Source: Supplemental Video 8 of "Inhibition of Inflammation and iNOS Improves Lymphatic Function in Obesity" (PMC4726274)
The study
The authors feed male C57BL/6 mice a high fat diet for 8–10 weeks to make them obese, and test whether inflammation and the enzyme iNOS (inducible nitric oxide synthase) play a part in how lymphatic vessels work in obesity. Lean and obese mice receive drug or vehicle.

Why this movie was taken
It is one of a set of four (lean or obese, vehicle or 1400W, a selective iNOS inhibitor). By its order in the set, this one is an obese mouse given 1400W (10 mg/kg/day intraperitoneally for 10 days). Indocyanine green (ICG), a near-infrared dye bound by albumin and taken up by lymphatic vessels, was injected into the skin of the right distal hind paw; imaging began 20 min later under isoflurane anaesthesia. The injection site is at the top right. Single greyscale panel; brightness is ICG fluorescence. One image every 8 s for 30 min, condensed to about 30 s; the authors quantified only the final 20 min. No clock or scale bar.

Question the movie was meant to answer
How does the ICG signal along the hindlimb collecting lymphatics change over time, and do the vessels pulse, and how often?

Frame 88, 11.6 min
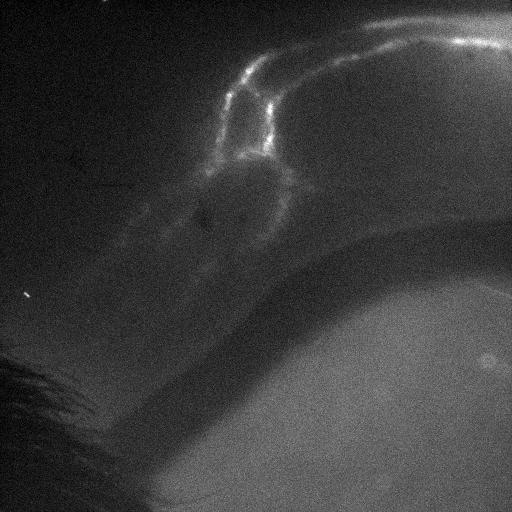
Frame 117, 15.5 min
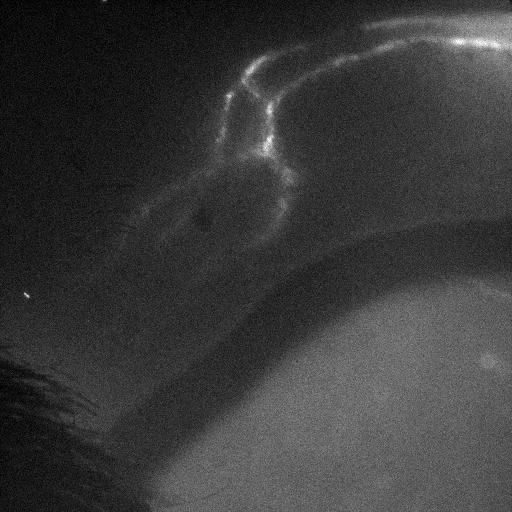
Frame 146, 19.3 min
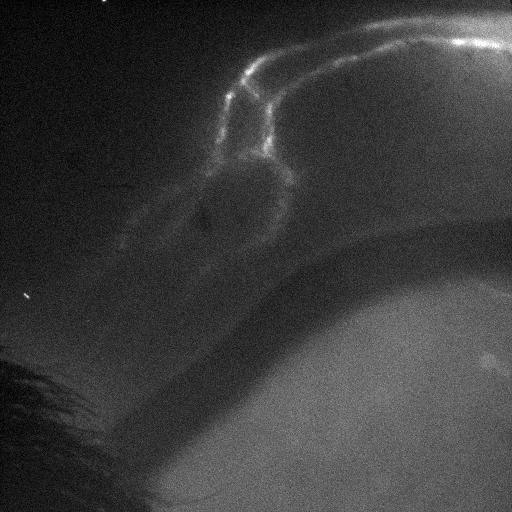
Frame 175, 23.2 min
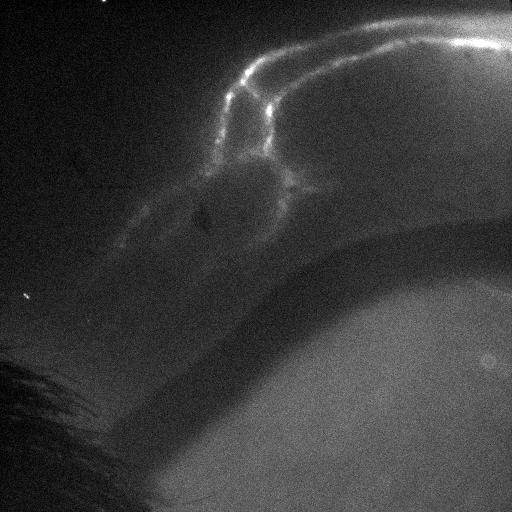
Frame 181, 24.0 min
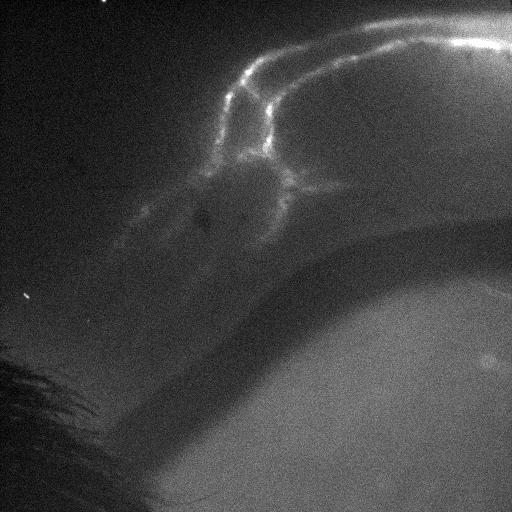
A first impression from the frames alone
One side branch fills outward from the loop, first as a phasic vessel and later as a reservoir that does not drain. Frames: the branch fills from the loop outward at 9.5-9.6 min, empties abruptly and refills until 11.1 min. It fills again from 22.3 min, lengthens in step with outer-route beats and is still filled at 30 min. Established: competent valves should stop a collector from filling its tributary. Inference: the branch is either a collateral being opened or a tributary with leaky valves, loaded by pressure pulses from the loop. The same vessel emptying quickly early and holding dye late suggests that its own contraction, tone or outflow changed within 20 min. Reflux or collateral opening under raised pressure would matter in obesity and could be missed when only pulses in the main collector are counted.

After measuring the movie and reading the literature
Leg lymph vessel backfills one segment, then stays full
In one obese, drug-treated mouse, dye from a loop of leg lymph vessels appeared to run backwards into one short segment of a side vessel, leaving within seconds in three early fills but staying to the end of the movie in a fourth, which looks like ordinary reflux of unproven cause.

Collecting lymphatics are chains of contractile segments divided by one-way valves. Where two collectors join, the end valve should stop lymph running back. What was not tested comes first: no valve, wall motion or pressure is visible here, and no second dye shows normal flow. All claims concern one branch in one mouse, with four fills.

The event is real. At frame 72 only the loop end of the branch is bright; one frame later it is filled, peaking at 33 over a resting 1.6 (SD 0.9). It empties within 8 seconds, and two weaker fills follow by frame 86. From about frame 165 it fills again over two minutes and stays so for the last seven minutes, though dimmer than at first. Outward spread is clear in 2 of 4 fills. All four stop in a similar place (x 340-377), and nothing beyond brightens. Drift, display steps and loop glow do not explain it.

During the first 4 minutes a faint line continues toward the foot, and its dye shifts toward the loop. I infer a tributary that normally drains into the loop, so the bright fills are reflux, probably held by a valve one segment upstream. Unequal washout could mimic the shift.

Late in the movie (frames 195-226) the branch brightens with the junction (r = 0.89) and against the outer route (-0.73), so it fills when the outer route is dim. In frames 176-194 the outer relation is absent (-0.12), and at 2.2-2.3 beats per minute the sampling may alias. The early phase has another pattern: the branch trails the lower loop by 3 frames and opposes the inlet.

Did the segment pump early and slacken later? This is untested. The junction brightened at 2 of 3 emptyings, but it makes larger jumps without any. The early fills came as the loop dimmed. The junction and inner limb brighten as late filling begins, so greater loop load explains retention as well as lost contraction.

A collateral path is less likely, because 0 of 4 fills pass the stop point. Nor is obesity or 1400W implicated: 1 of 5 other movies, an obese control, has a comparable segment with three large jumps, of unresolved direction; two lean movies have full medial branches that cannot be read.

Figure 8, of this experiment, and the supplement report pulse frequency only; Figure 4e-f was not opened. Valve back-leak in isolated vessels is known, and popliteal valves were unaffected by diet. What remains new is only this time course in one living branch: a small new case of reflux.

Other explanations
(1) Collateral outflow opening away from the loop: about 10%. For: outward front. Against: early dye in the same line moves toward the loop, and 0 of 4 fills pass the stop point. (2) Dye arriving from the foot end: about 5%. Against: distal stretch stays at 1-4 and frame 72 lights the loop end first; a packet crossing within 8 s is not wholly excluded, and 2 of 4 fills give no clear direction. (3) Two overlapping vessels or depths: about 10%. For: a second upper spur lights at frames 5-7 and late; the late fill ends slightly shorter. Against: both fills lie on one line. (4) Display change, drift, or glow from the loop: under 3%; drift, no-vessel lines and the opposite sign of the outer route speak against it. Subsidiary doubt, about 25%: the early dye shift is unequal washout and not flow, which would remove the main ground for calling the vessel a tributary. For the late retention: higher loop load is as good as loss of contraction, since junction and inner limb brighten from about frame 168. Obesity or 1400W as cause: untested, one movie per group.

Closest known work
Nearest opened: PMC8931217 (passages): back-leak across isolated single valves, detected as swelling of the upstream segment; western diet impaired mesenteric but not popliteal valves. Same: leak into one upstream segment. Differs: isolated vessels, no tributary in a live mouse; its popliteal result speaks against a diet effect here. PMC3979858 (passages): near-infrared imaging of leg collectors on high fat diet; defines dermal backflow as retrograde flow from pressure and valve deficiency, and saw no dermal backflow or collateral rerouting after 17 weeks. PMC4785392 (passages): valves opening and closing with the beat in flank collectors. PMC5935665 (passages): maps superficial and deep medial leg systems; no tributary reflux passage returned. Not opened, abstract only: PMC6650476 (valves open at rest and can allow some backflow); PMC8327699 (reflux from the thoracic duct into a tributary after surgery). Left as new: only the time course in one live branch, three short fills and then one retained fill, beating with the junction and against the parallel route. Searches matched titles and abstracts of open papers only.

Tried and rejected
Display steps, drift and loop glow (no-vessel lines) do not produce the signal. Foot-end entry not supported. Beat-locking of the early fills: lag scan shows some values above the null but of a different pattern and uncorrected for many tests, so only frames 195-226 are called beat-coupled. Video 3: side segment (20-50 px) jumps from 4 to 17 at frame 197, and again near 208 and 225 (15-18; baseline 1.4, SD 0.6), fading to about 5 between; nothing rises beyond 62 px. Its correlation with the feeder is -0.75 at lag 0, against an in-step feed; the feeder's background strip may include the new branch, so it is not used either way. Video 6: branch full from the start, weak relation to inner (+0.29) and outer (-0.30) vessels, no null run; the distal reading failed numerically. Video 5: blind-ended bright limb nearly static. Video 7: image jumps at frames 209-210.

